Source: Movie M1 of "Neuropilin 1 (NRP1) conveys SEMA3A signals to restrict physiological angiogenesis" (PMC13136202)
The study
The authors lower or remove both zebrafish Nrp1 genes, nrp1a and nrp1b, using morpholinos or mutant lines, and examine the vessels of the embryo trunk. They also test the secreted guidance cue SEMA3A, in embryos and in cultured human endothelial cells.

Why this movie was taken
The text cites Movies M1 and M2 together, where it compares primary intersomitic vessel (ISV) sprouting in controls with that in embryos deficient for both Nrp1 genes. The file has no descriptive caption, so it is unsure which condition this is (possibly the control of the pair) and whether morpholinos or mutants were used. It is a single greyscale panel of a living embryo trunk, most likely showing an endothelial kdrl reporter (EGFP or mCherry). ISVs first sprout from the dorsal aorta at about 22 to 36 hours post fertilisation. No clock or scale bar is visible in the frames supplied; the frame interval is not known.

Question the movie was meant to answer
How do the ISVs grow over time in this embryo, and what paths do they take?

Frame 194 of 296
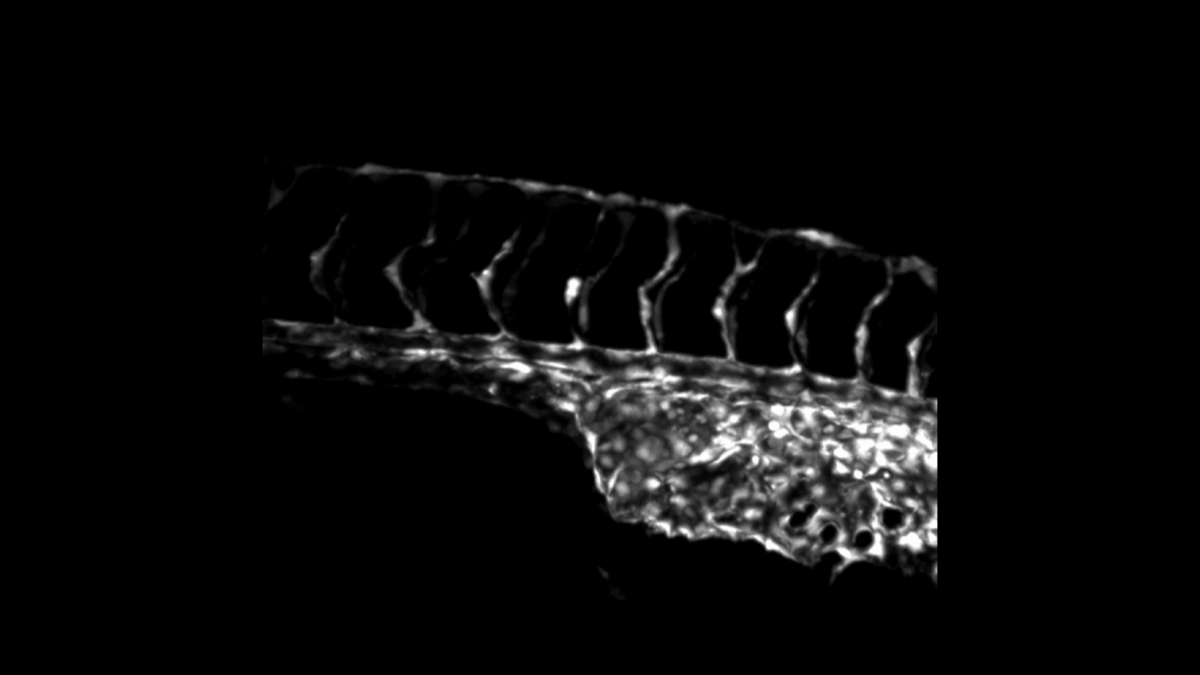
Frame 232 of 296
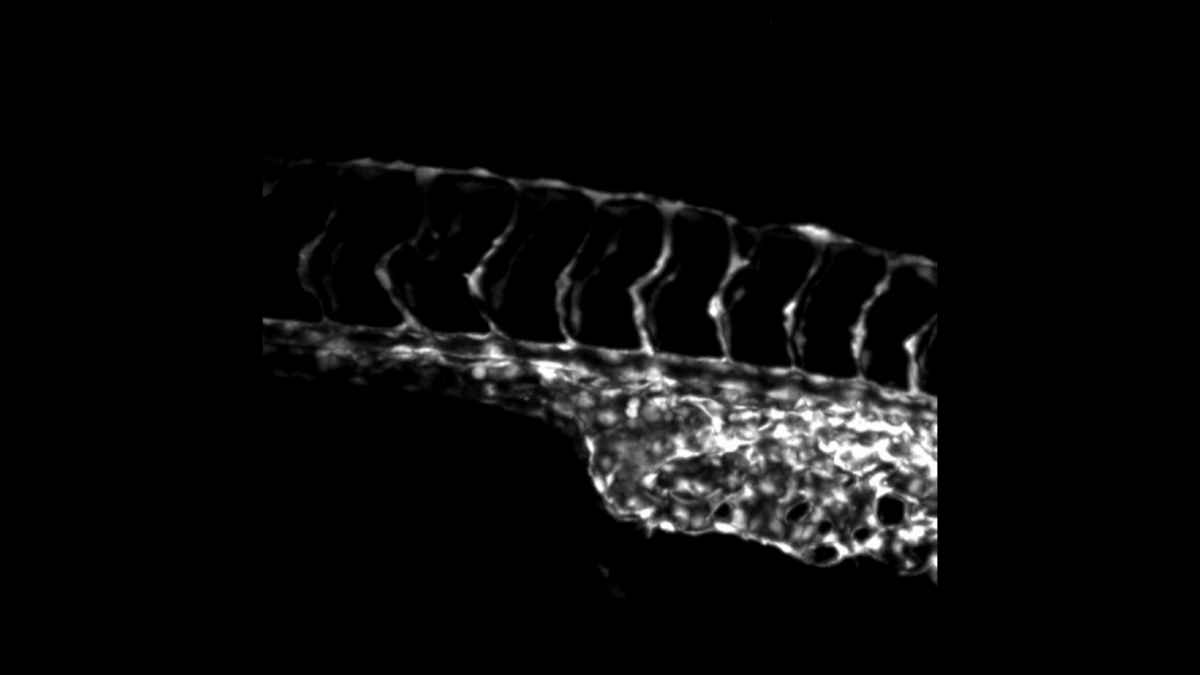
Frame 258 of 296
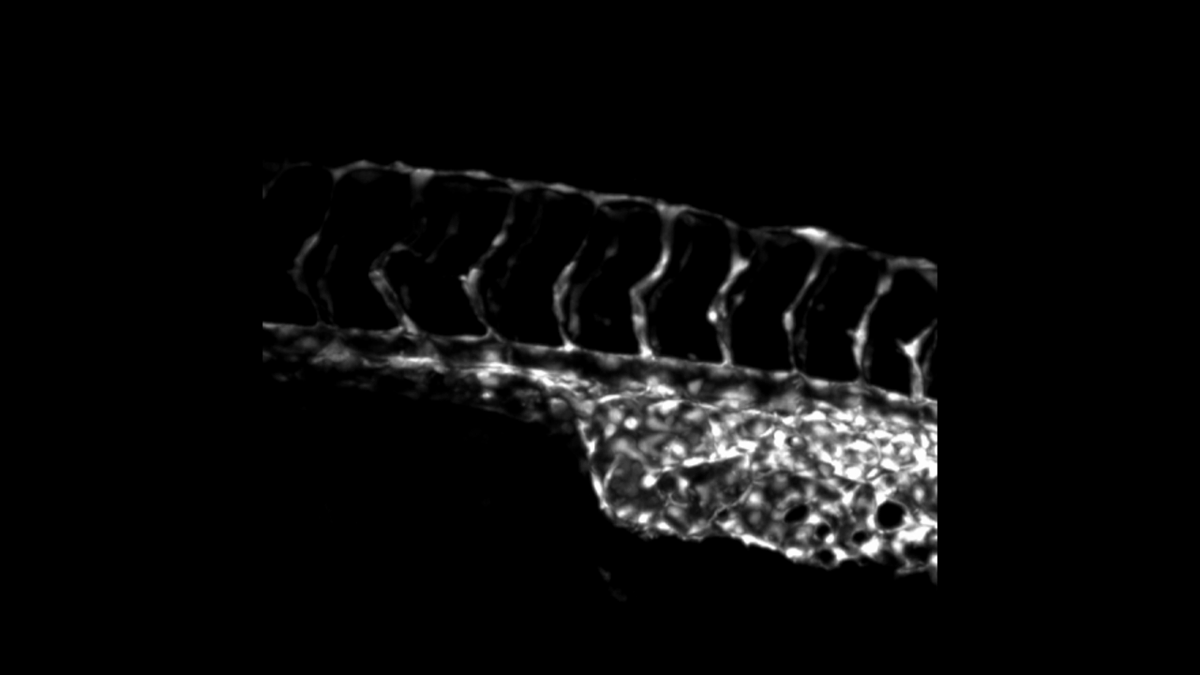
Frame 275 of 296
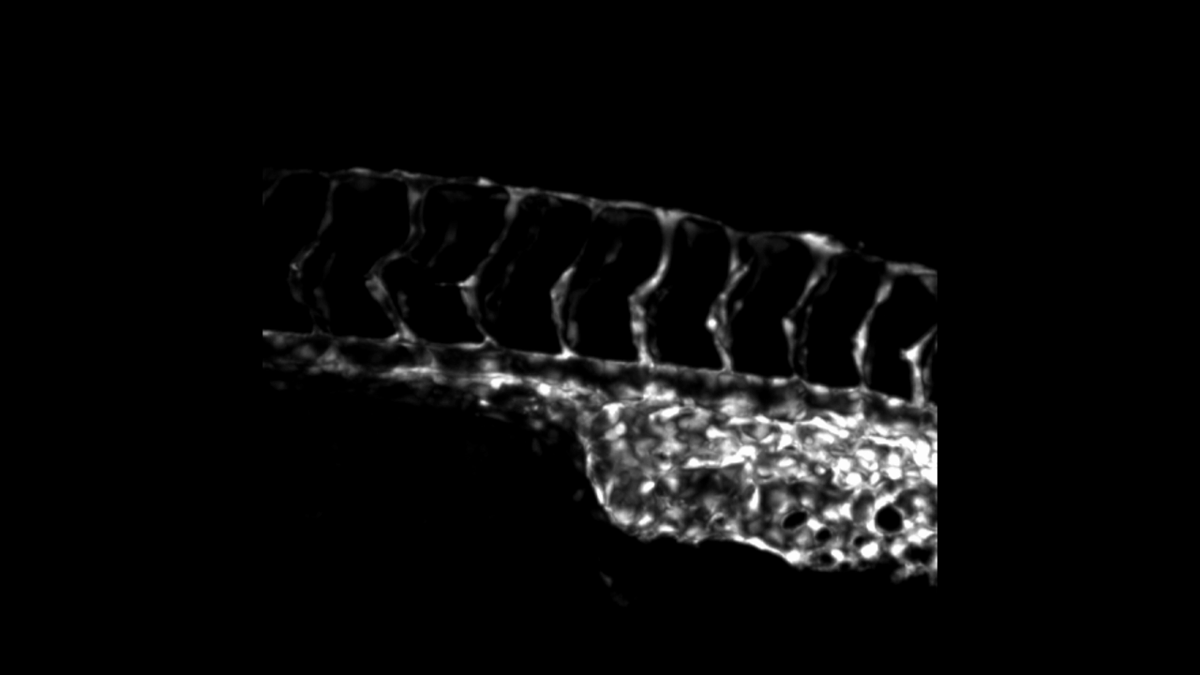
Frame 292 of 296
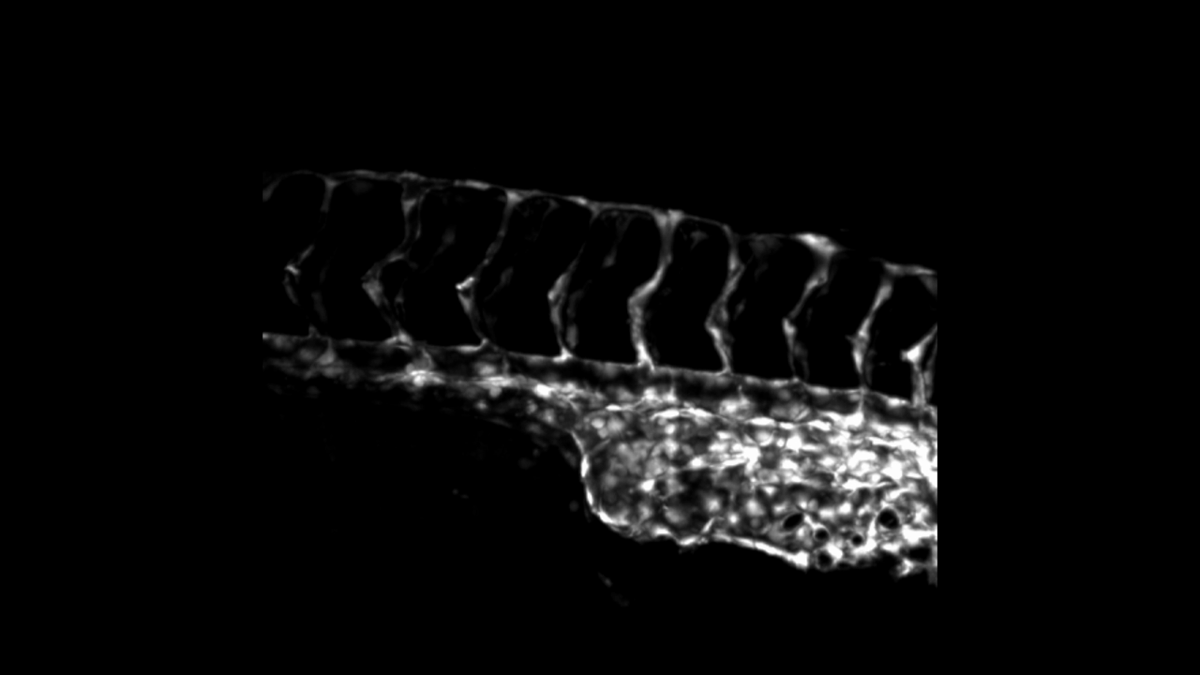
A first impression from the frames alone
The ninth ISV's aortic foot appears to thin before a venous strand reaches it. Seen: around frames 208-242 the ninth's lower shaft narrows to fine strands, and near 242 it looks almost interrupted above the aorta. Only afterwards (about 267-292) does a strand cross the aorta from the venous side and thicken below the same foot. The eighth's foot also stays thin. Known: some ISVs become veins when a secondary sprout joins, and their aortic link then regresses. Inference: if thinning really comes first, this ISV may be primed for a venous fate before contact, or a weak foot may attract or favour the venous sprout. Overlap with the contralateral ISV could mimic the thinning.

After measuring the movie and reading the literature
Vessel's aortic foot thins before vein clearly attaches
In one living zebrafish embryo a trunk vessel's root on the main artery shrank to a thread before a strand from the vein was clearly seen beneath it, which resembles a published early sign of a vessel becoming a vein, but three other thin-rooted vessels in the same embryo gained no clear strand.

Fate, junctions, flow and depth cannot be tested in these projections, so the claim rests on order of appearance alone.

Intersomitic vessels (ISVs) of the zebrafish trunk begin as aortic branches; some become veins when a secondary sprout from the cardinal vein joins and the aortic link is lost. The first reader proposed that the ninth ISV's foot thins before a venous strand reaches it.

The count is unfavourable to a general rule. Of seven measurable feet, four end thin, and one of those four, the ninth, has a resolved strand by the end. The eighth thins earlier and further and gains none.

For the ninth the thinning itself is seen. Its dimmest point falls from above 100 at frames 155-164 to 24 at 181 and stays low, while the shaft above remains bright and the far-side vessel is separately visible. This is earlier and more abrupt than frames 208-242; the near-break at 241 is one low reading. Lasting vertical drift starts only near frame 250.

The strand is plain at 284-292. Tested against random columns at every time point, signal below the foot is unremarkable until frame 185, in the top 4.2% from 190 and exceeds every column from 215. So its measurable rise follows the thinning, but by as little as two time points, from a broad column already present, and later gains partly reflect a darkening aorta. First contact cannot be dated.

In Movie M3 the two ISVs that gain strands have narrower feet at frames 34-42 than the third: 13 and 17 against 24 px at threshold 130, and similarly at 160. At threshold 100 the first of them is not clearly thinner. The strands near those feet later, judged by eye. Three vessels would split this way by chance one time in three, and the third also narrows later without a strand. M2 was unreadable; M4 was not tested.

The source paper does not discuss or plot this in the text, Figs 1-3 or S3. Its legend gives this embryo as nrp1a-/-;nrp1b+/-.

PMC6737902 already reports that future veins usually have a single-cell aortic base when the sprout joins, and that 38.2% of ISVs show regression behaviour without any secondary sprout. Normal remodelling is thus my preferred explanation, at about 60%. 'Primed for a venous fate' is an inference by resemblance; that a weak foot attracts the sprout is untested.

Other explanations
1. Common foot thinning unrelated to venous joining (stretching, cell rearrangement, lack of perfusion), the strand at the ninth being coincidental: about 25%. For: 4 of 7 feet are thin and 3 of those 4 lack a resolved strand; M3's non-joined ISV also narrows later. Against: 3 of 7 remain thick; thin feet without strands could be future veins not yet joined; M3 order at 3 of 4 width settings.
2. Venous contact first, hidden in the diffuse column, thinning second: about 12%. For: column present from frame 104, and its contrast rises as soon as 2 time points after the drop. Against: until frame 185 its contrast is within the random range and it is 12-16 px wide, not a thread.
3. Projection, drift or display artefact for the thinning: about 3%. Against: the far-side ISV is separate, other feet do not drop at 164-181, and lasting vertical drift begins only near 250. The dip at 241 and late sharpening of the strand are less safe, because drift and aortic dimming start about then.

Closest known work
Nearest: PMC6737902 (opened). Primary ISVs are pre-patterned before secondary sprouts arrive; most future venous ISVs hang from the aorta by one cell when the sprout joins, most arterial ones by several (12 aISVs, 40 vISVs); cells of future veins move dorsally beforehand; without secondary sprouts (ccbe1 morphants) 38.2% of ISVs still show regression behaviour, including a thin membrane connection. Same: thin aortic base before venous joining. Different: junction and polarity markers, known fates, many embryos, no Nrp1 mutation. It also fits thin feet lacking a strand, as in ISVs 4, 5 and 8 here. Left as new: only the genotype of this single embryo, which is untested as a cause.
PMC6294260 (opened): flow-driven upstream migration after venous connection, a later phase.
PMC8205915 (abstract only): mentions a Notch pre-pattern in ISVs.

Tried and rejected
A quartic aortic-wall fit failed on the left and was replaced by a dynamic-programming wall, which still misplaces the wall near ISV 3 at about frames 134-155; ISV 3 was left out of the count. Half-maximum width merges near and far ISVs (13 px at 237), so neck brightness was used. The first report said the column brightness was nearly flat and that dimming explained much of the contrast; the null at every time point shows a modest real rise from frame 190, so that was narrowed. M3 width depends on threshold: 100 does not clearly separate ISV 1 from ISV 2, half-maximum, 130 and 160 do; some readings failed (-1), and 2-5% of pixels are saturated. M2 gave no usable foot or strand.

